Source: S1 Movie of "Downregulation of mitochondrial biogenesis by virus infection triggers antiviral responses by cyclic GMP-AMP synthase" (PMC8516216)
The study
The authors infect cultured cells with measles virus, an RNA virus, and examine mitochondrial shape, mitochondrial DNA and antiviral signalling in them.

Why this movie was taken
It is one of three time-lapse movies following infected cells live, and the one that shows the EGFP channel. The cells are Vero-hSLAM (Vero monkey kidney cells stably expressing the measles virus receptor SLAM), in a glass-bottom dish at 37°C and 5% CO2, infected with rMV-EGFP, a recombinant measles virus that makes EGFP. Green is EGFP and marks infected cells. The cells were also stained with MitoTracker for mitochondria, but that channel is not apparent in the two frames checked. Single panel, laser confocal microscope, one image every 6 min. The timing is unsure: the caption says imaging began 8 h after infection and ran 13 h, with staining at 10 h; the methods say from 11 h, for 20 h. No clock or scale bar is visible in the two frames checked, and many of the file's frames are repeats.

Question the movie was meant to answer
How, if at all, do the EGFP signal and the shape and arrangement of the cells change over time after infection?

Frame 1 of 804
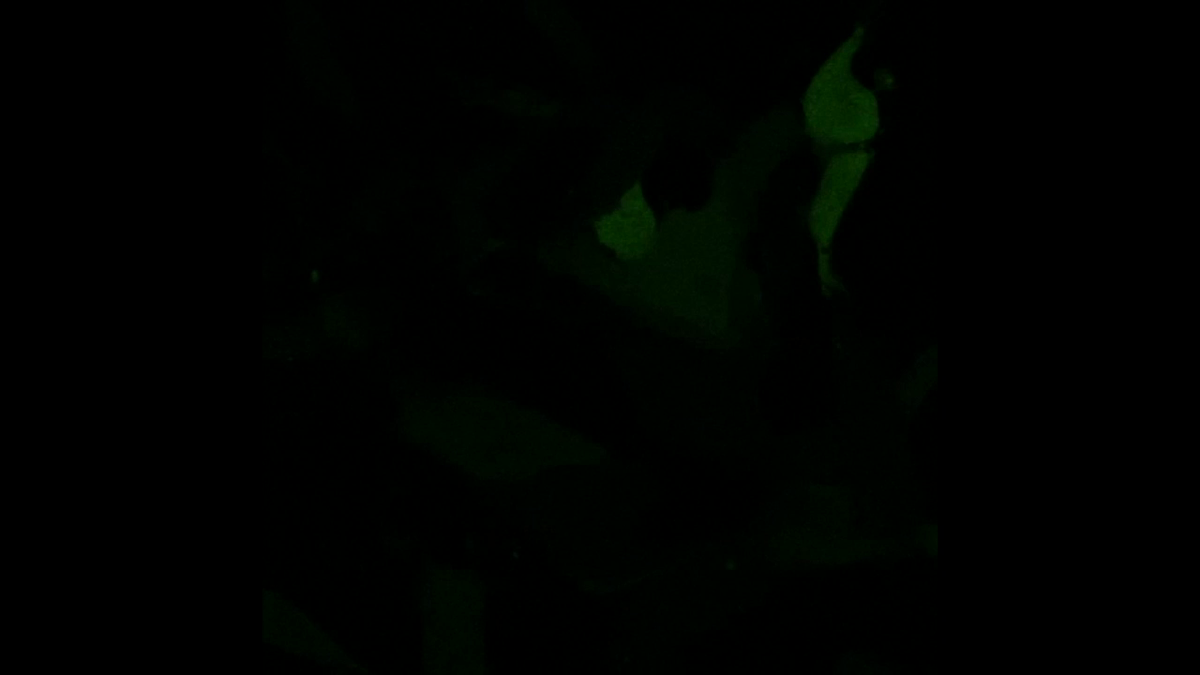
Vero-hSLAM monkey kidney cells display SLAM, the receptor that the measles virus attachment protein H binds before the fusion protein F merges viral and cell membranes. The viral polymerase then transcribes and copies the RNA genome in the cytoplasm, and here it also transcribes an added EGFP gene, so EGFP reports viral gene expression. In other work, H and F reaching the surface of infected cells fuse them to SLAM-bearing neighbours, building multinucleated syncytia. The movie can test this because free EGFP diffuses through any shared cytoplasm. It cannot show the mitochondria, whose stain is not apparent.

The infection is at an early, uneven stage of expression. Three compact or tapered cells already make clear EGFP, which fills their bodies diffusely, while a broad neighbour beside one of them is much dimmer and several other cells are barely above background. That spread probably reflects different entry times, viral doses or cell thickness; the faintest signal could be autofluorescence. The two bright cells lying end to end keep a dark boundary, and the bright compact cell contrasts sharply with its broad neighbour, so neither pair appears to share cytoplasm freely. The broad cell could already be a small syncytium, but without a nuclear marker this is unresolved.

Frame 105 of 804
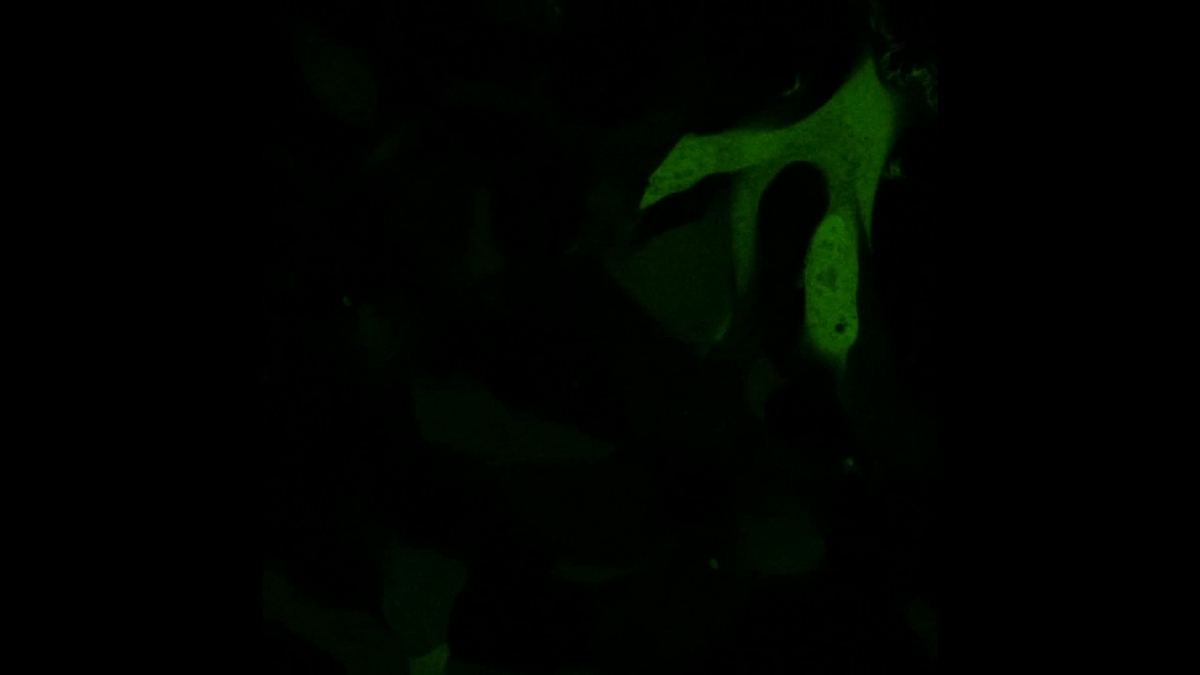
Infected cells are now fusing with their neighbours. The upper of the two end-to-end cells merges with a dim arm-like neighbour: within one 6-min imaging step its EGFP falls by about 40% as the arm's more than doubles, and within 18 min the two match. That opposite change fits cytoplasm mixing through an opened fusion pore, probably made by H and F acting on SLAM, better than new synthesis in the arm. The merged cell then brightens overall, consistent with continued viral gene expression outpacing dilution. The compact cell stretches into a spindle and, late in the interval, comes to lie against and partly over this body. Both already carry similar EGFP, which hides the border, and the brighter strip where they meet fits overlap, so only contact is shown, not fusion.

Fusion is selective. The lower end-to-end cell brightens but keeps a sharp edge against the syncytium, and the broad cell stays dim. Perhaps the lower cell has too little surface SLAM, which infection is reported to lower in other work. The first note's broad cell was at least two cells, since only the arm gained EGFP.

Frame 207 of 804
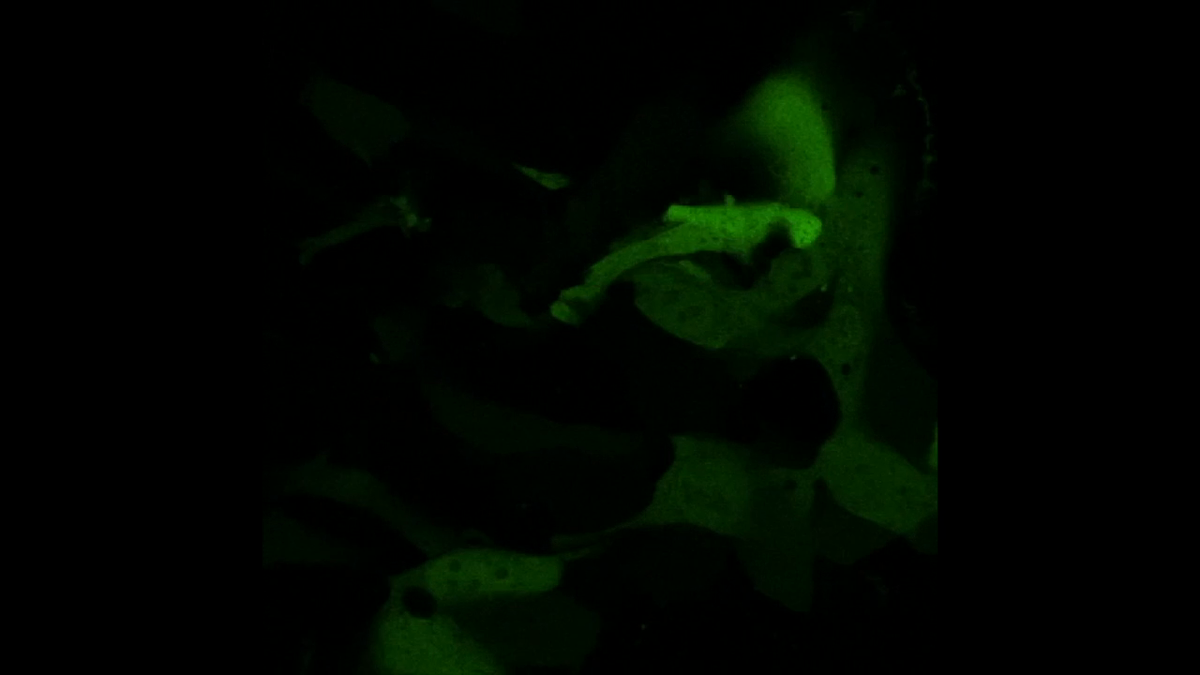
Fusion has now spread outward, recruiting previously dark cells into a broad, thin syncytium. The lower end-to-end cell holds its bright EGFP for half the interval, then drops to about a quarter within 18 min as a group of cells below it lights up. Such reciprocal change fits EGFP pouring through new fusion pores, faster than those cells would plausibly make it themselves. The lower cell was therefore fusion-competent: it spared its infected neighbour but joined dim, probably SLAM-rich ones, which fits the receptor-loss guess without testing it. The broad cell brightens later and connects with the sheet, where several faint oval outlines look like nuclei.

At about the same time a dark, fan-shaped cell beside the upper body lights up as that body dims by about a fifth, probably another fusion, before this fan fades and withdraws. The older bright bodies contract. The thin arm withdraws and the upper body rounds into a blurred mass, probably rising from the dish. The spindle remains a separate cell: it becomes brighter than the adjoining body behind a visible edge, shrinks into a dense strand and parts from it, perhaps from cytoskeletal retraction or early cytopathic damage. Another EGFP-positive cluster emerges separately, by local expression, fusion or migration.

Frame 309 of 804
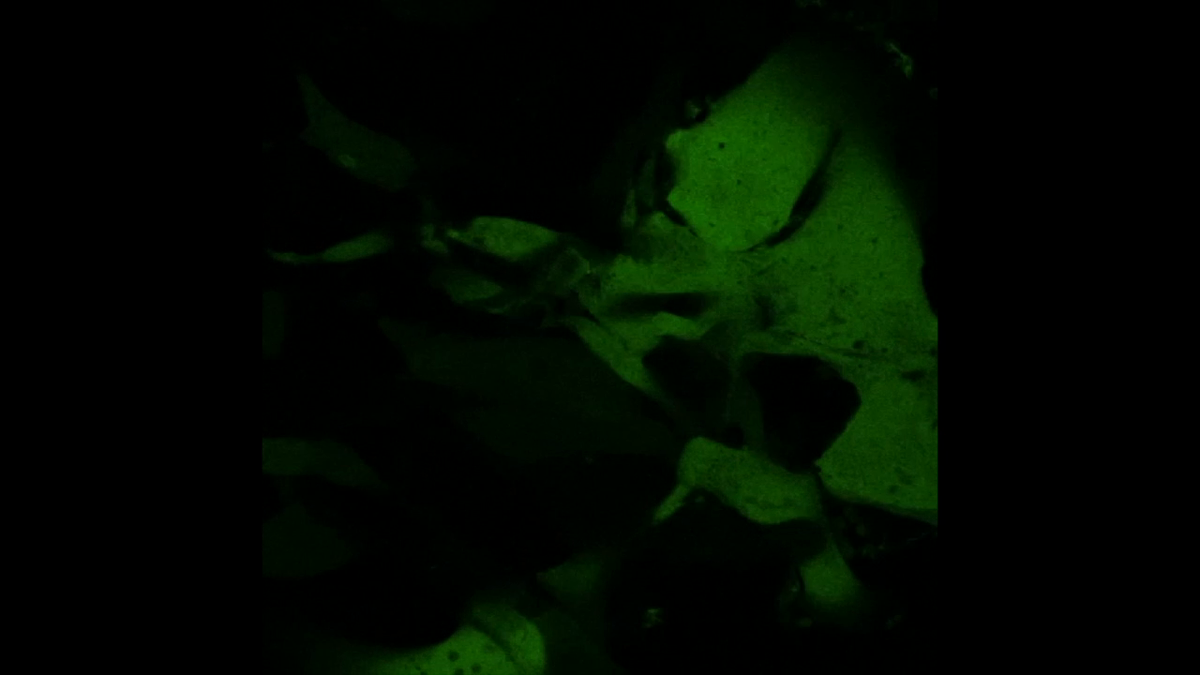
The syncytium is becoming one larger, more evenly mixed body. Early on, several oval nuclei with dark, nucleolus-like patches show through it, supporting a multinucleate state. Internal borders then fade as EGFP rises across the sheet, from continued viral expression and probably from further fusion.

The two older bright bodies press together as matching lobes with a cleft between them. One lobe, probably the upper body's base, then drops to about the sheet's EGFP level within 6 min and disappears into a dark crescent, while the other stays bright behind a sharp edge. That fits one cell emptying into the syncytium and shows that the two were separate cells. The remaining cell spreads into a broad polygon, so the earlier contraction was not terminal damage. Its EGFP falls as it spreads, but it stays brighter than the sheet and keeps a rounded edge where its lower end meets it; flattening could explain the fall, and fusion is only possible.

The sheet's ragged inner edge and lower extension narrow into strands around dark cells that have not gained EGFP, suggesting tension or squeezing between neighbours. Separate cells also brighten, so infection continues beyond it.

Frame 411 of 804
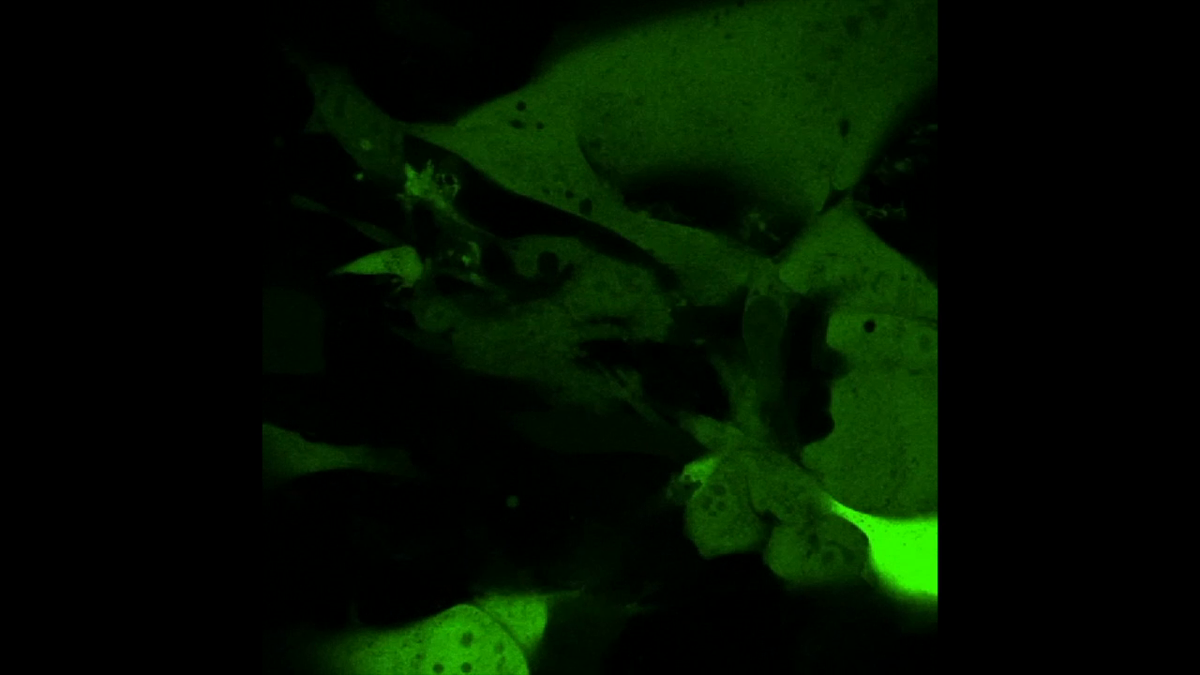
The polygonal cell now fuses with cells above it, building a second large body beside the older sheet. Its EGFP falls as a previously dark area above it climbs from background to nearly the same level within about 24 min, which fits cytoplasm pouring through new fusion pores. This upper mass then sweeps across the field and meets an arm extended from the sheet, leaving a dark gap. Meanwhile its junction with the older sheet narrows to a thin neck, probably under cytoskeletal tension, though reduced adhesion could contribute. The older sheet becomes about 40% brighter than the upper mass for much of the interval, so the two are not freely sharing cytoplasm. A persistent seam suggests that the older sheet itself is not fully merged.

In the centre, small bright cells fade as their broad, dim neighbour brightens, probably another fusion. A rounded cell in the lower cluster instead brightens gradually, fitting viral expression or restricted exchange. Late on, a very bright cell or syncytium appears beside it with a sharp edge, having probably moved in without fusing.

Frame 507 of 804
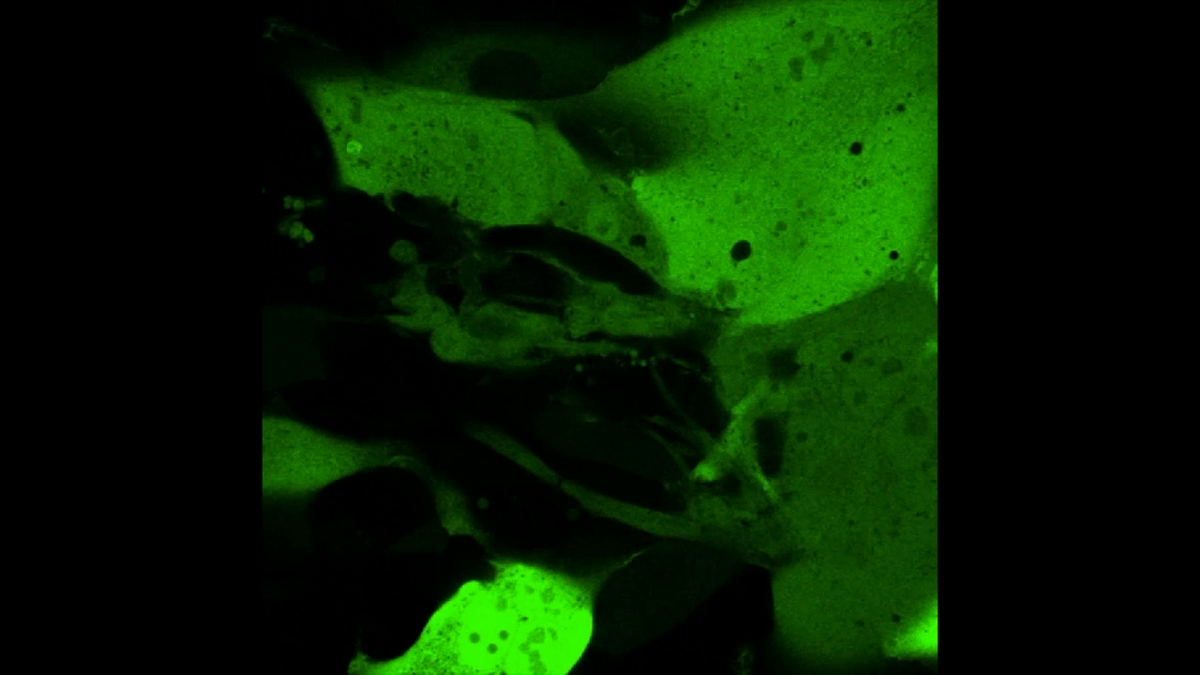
The infected cells are forming several large fused bodies that touch without all sharing cytoplasm. The upper mass and the older sheet close the gap between them, yet late in the interval the upper mass more than doubles its EGFP within 18 min while the sheet and the arm beside it stay dimmer behind sharp edges. Synthesis would hardly be so sudden, so it probably fused with a strongly expressing cell outside the field; thickening could contribute.

Real mixing occurs elsewhere. A newly arrived bright cell spreads at the upper edge, then dims as its faint neighbour more than doubles in EGFP within one 6-min imaging step, fitting fusion. Two cells at the bottom lose their seam, then brighten and contract together, suggesting continued viral expression and cytoskeletal tension. The sheet widens and takes in part of the lower cluster, while the very bright cell beside it withdraws, leaving a detached tail fragment. Late on, a dark elongated cell touching the remains of that cluster gains EGFP, probably by fusion. Central cells thin into strands between cells that remain free of EGFP, so being squeezed by these neighbours may add to contraction and lost adhesion.

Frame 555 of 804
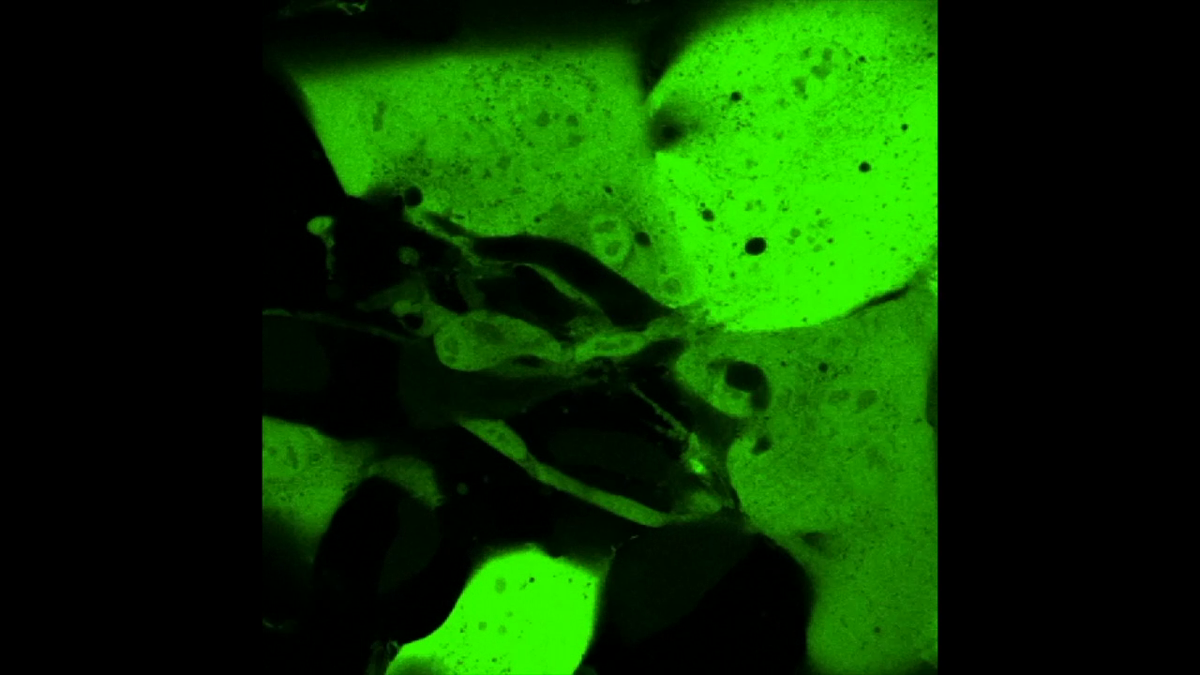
The fused bodies keep recruiting neighbours, but they are also accumulating EGFP and contracting. Early on, the dim cell along the upper edge brightens while the body beneath it dims slightly. Their levels match and the seam vanishes, as expected if a fusion pore let their cytoplasm mix. The merged body then brightens overall.

The upper mass continues its steep rise and levels off only as its signal nears saturation, which fits continued inflow from a strongly expressing partner as well as viral expression; its rounding margin suggests that thickening contributes. Its border with the newly merged body becomes hazy, perhaps through overlap, but the EGFP step remains. A cleft opens between it and the older sheet, further evidence that those two are not mixing. New round, EGFP-free holes in the mass are probably vacuoles; some contain MitoTracker-stained material in the companion recording of this field. Dark patches inside round outlines elsewhere look like nucleoli within nuclei that EGFP has entered.

The sheet roughly doubles in EGFP. Its inner edge closes around an EGFP-free cell, which the companion recording shows to contain mitochondria, and retracts from the thinning strands, probably under cytoskeletal tension with weakening adhesion.

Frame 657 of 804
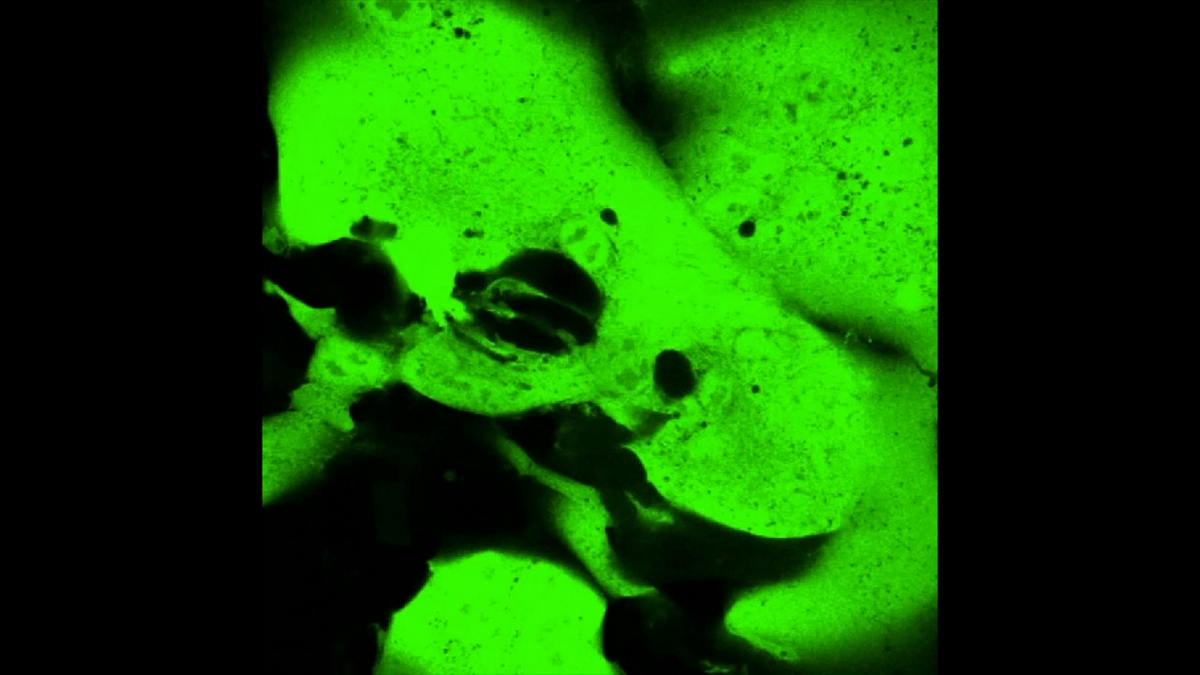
The large fused bodies are now exchanging cytoplasm or approaching the same EGFP load. The upper mass dims while the adjoining merged body and the older sheet brighten, and the step and seam between mass and merged body fade, which fits new fusion pores. Later, however, a cleft and a diagonal edge reappear, with the merged body now brighter than the mass. Mixing was therefore partial, or overlap and thickness changes mimicked it.

Smaller fusions are clearer. A barely visible cell beside the central body lights up to match it within about 12 min. A cell next to the bottom body gains EGFP at the same time. Another dark cell further out follows, filling within 18 min as the infected cell below it dims. The central body then joins the sheet, enclosing several cells that hold stained mitochondria in the companion recording but no EGFP, with old infected strands running between them.

A bright lobe grows from the merged body into a ragged tongue, probably thickened, contracting cytoplasm. Most large holes in the upper mass vanish, so progressive vacuolation is not supported. A dim cell below the sheet still resists fusion.

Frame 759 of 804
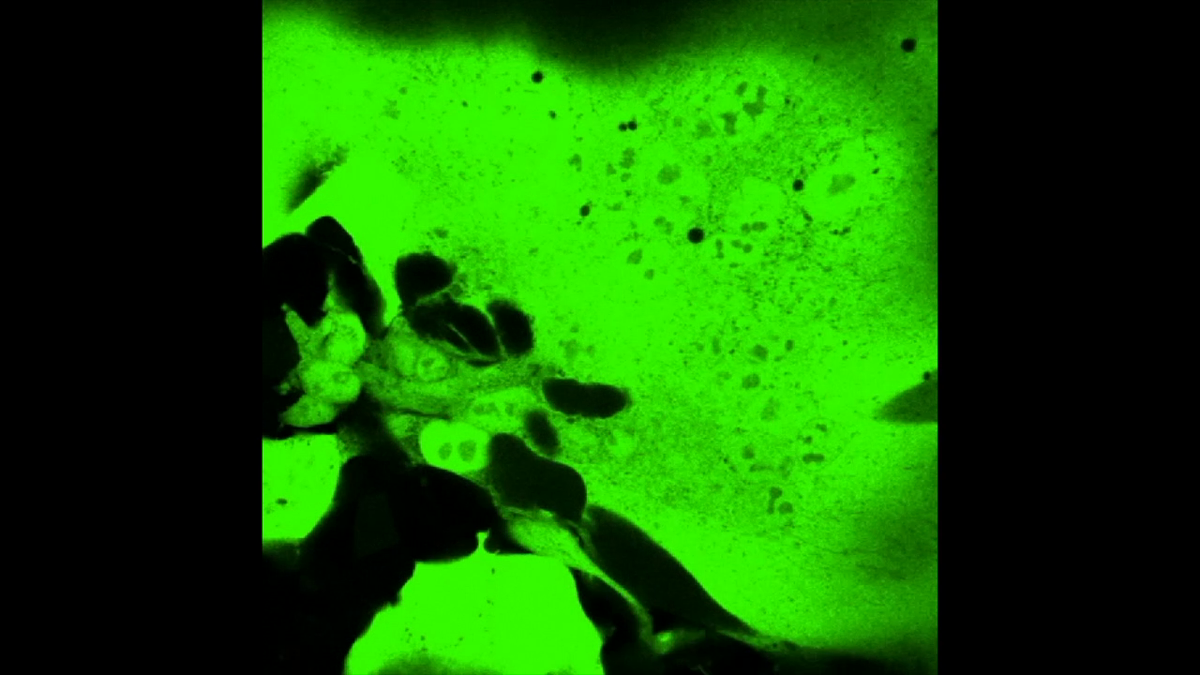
The upper mass and the body beside it are now probably one giant syncytium. The cleft between them shortens and then closes midway, and no seam or EGFP step follows, although the near-saturated signal could hide small differences. That persistence favours true fusion over the overlap I allowed for in the last note. Many scattered nucleolus-like patches, some within round nuclear outlines, support pooling of many nuclei.

A dark cell below the older sheet lights up early as the infected body at its outer end dims, fitting EGFP entry through a fusion pore. EGFP then becomes stronger in its nucleus than in its thin cytoplasm, probably because free EGFP enters nuclei and the nuclear region is thicker. A very bright rounded body later occupies that outer end, through contraction or arrival.

The syncytium also closes around the central EGFP-free cells, which shrink into separate dark islands. Most of these islands contain stained mitochondria in the companion recording of this field, so they are unfused cells rather than empty spaces. A dim neighbour and the bright bottom body likewise keep sharp edges, so contact still does not guarantee fusion.

